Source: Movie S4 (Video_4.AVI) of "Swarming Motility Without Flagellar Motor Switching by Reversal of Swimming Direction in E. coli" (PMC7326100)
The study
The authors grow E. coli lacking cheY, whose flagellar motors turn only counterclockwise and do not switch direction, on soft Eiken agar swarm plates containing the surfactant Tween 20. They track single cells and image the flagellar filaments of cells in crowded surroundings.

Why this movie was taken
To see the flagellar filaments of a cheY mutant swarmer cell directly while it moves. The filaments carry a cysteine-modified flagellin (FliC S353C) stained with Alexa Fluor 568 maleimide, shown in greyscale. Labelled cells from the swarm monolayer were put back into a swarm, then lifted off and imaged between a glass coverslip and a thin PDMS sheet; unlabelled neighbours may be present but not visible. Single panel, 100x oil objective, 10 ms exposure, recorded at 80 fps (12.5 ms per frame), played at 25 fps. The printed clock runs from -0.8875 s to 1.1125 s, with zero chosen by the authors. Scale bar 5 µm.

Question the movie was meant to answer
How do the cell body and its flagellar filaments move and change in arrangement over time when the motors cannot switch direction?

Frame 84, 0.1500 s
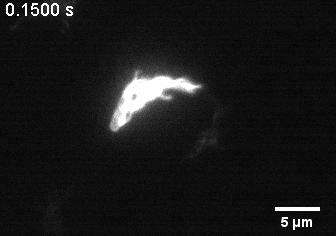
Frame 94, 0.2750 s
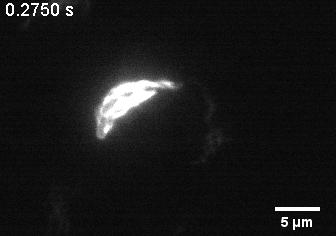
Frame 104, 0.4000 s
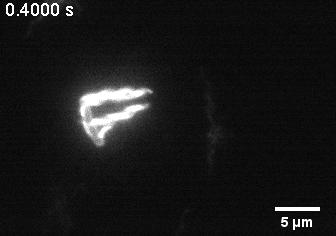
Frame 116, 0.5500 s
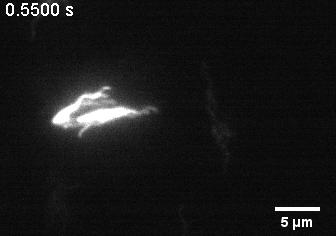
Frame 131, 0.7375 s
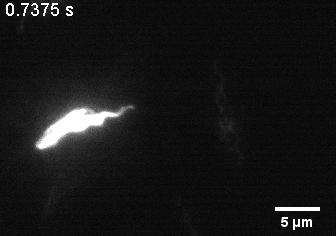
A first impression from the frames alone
Apparent exchange of leading pole by body rotation beneath filaments that keep trailing. Seen: the outlined old leading pole turns steadily from down-and-forward to broadside and then behind, while the bundles point back along nearly the same direction and the cell keeps travelling the same way. Known: wild-type E. coli in swarms can back up by moving the bundle to the other pole, which reverses travel without turning the body. Inference: here the poles change roles while travel direction is kept, the converse outcome, and no motor reversal is needed. The hooks or filament bases would have to keep transmitting torque while bending through a large angle. Body saturation around 0.55-0.74 s limits certainty.

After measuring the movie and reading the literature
Turning cell swaps ends but keeps going
A bacterium whose motors cannot change direction turns its body under its trailing flagella, so its old front becomes its back while it keeps moving roughly the same way; the authors already show this in their Figure 2.

A limit first: no pole or membrane marker exists and the old pole is hidden after about f114, so the end of the exchange is inferred, in one cell.

E. coli normally swims with a bundle of flagella behind one end. Cells without cheY cannot reverse their motors, so the question is how they turn back. The first reader saw the body of the bright cell turn under filaments that kept trailing, so that the old front became the back while travel went on.

The pixels agree. From f66 to f114 the dim outlined body turns about 140° in one sense. The filaments turn by about 40°. Travel changes by -1 to 65°, depending on the windows compared, and never reverses. The new front edge is continuous from f112 to f132. Drift, bleaching and repeated frames do not explain it.

Ends are exchanged by body rotation in 3 of 5 other movies (S3, S6, S7), with larger changes of travel direction than here. S1 and S5 back up instead. These are chosen examples and say nothing about how common each mode is.

This is the published result. Figure 2 comes from this movie, marks the initial head with a red dot, follows it from front to broadside to back, and states a small change of moving direction. The text gives the same sequence. Figure 6A draws it beside the other mode, which Figure 3 illustrates, and Figure S11 plots the angles. The reader's 'converse outcome' is one of the authors' two modes. Torque passing through a bent hook is established knowledge (a check openings). The nearest other paper opened, PMC5703839, needs a motor switch and describes reversed travel.

One detail differs. The paper says the cell stopped at 0 s and turned about a pinned head. The head still moves 4.3-4.5 µm from f76 to f98 at every threshold tried and slows only around f96-106. The cell does slow, to 11.7 µm/s at f65-73, and S6 nearly stops before its turn, so a jam before turning is not refuted. S6, and S7 by eye, also turn clockwise, against the drawn scheme, perhaps because they touch the other surface. What turns the body, filament thrust or an unseen neighbour, is untested here.

A membrane label in many cells, with head speed plotted against body angle, would settle the pinned-head point. Overall: real, correctly read, and already the source paper's own claim.

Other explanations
(1) Filaments sweep over a fixed body (the S5 mode): body turns about 140°, filaments about 40°; in the body frame filaments do shift toward the old head, so partly true; as sole cause 3%. (2) Old pole returns to lead during saturation: front edge continuous, no second broadside view; 3%. (3) Tilt out of plane or a second overlapping cell: drawn length steady f100-114, less so earlier; 3%. (4) Uniform drift: neighbour moves the other way; 1%. (5) Motor switching or curly filaments: genotype, and the paper states filaments stay normal; filament pitch not measured here; 2%. (6) Turn caused or helped by an unseen neighbour instead of filament thrust: neighbours unlabelled, cannot be tested; about 30% as a substantial contribution.

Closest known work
PMC7326100 (source, opened): same movie, same event, same reading; nothing is left as new in the finding itself. PMC5703839 (opened, passages): reversal in agar and liquid crystal when a filament flips to the other side after a CCW-to-CW switch with a locked hook; same in that filament and body change relative orientation, differs in needing a switch, with the body not reoriented in the liquid crystal and travel reversed. PMC6126814, PMC6874566 (openings only, not opened): hook as a flexible universal joint that transmits torque. Turner et al. 2010 (not opened; as cited): wild-type swarm reversals with motor switching and curly filaments.

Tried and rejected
'The cell never falls below 10 µm/s' from my first version is withdrawn: windows gave 9.9 µm/s at f135-143 and 5.0 at f151-161. What stands is that it does not drop below 11.7 µm/s in the sampled 8-frame windows between f50 and f123. The S1 control shows the measure does detect a stop (about 4 µm/s at 0.48-0.64 s). Head tip by projection after f102 rejected: it jumps to bundle tips at low thresholds and at all thresholds after f106; lowest point after f110 rejected for jumping to a side filament. S7 shape centroid not used as a head test, because filaments dominate. Whole-shape orientation rejected as body angle. The turn is counter-clockwise in S4 and S3 but clockwise on screen in S6 and, by eye, S7; the paper's scheme draws counter-clockwise. Those two are swimming cells between two surfaces, so the side they touch may differ; not pursued. Searches for other reports of this kept-direction end exchange found only the source paper.

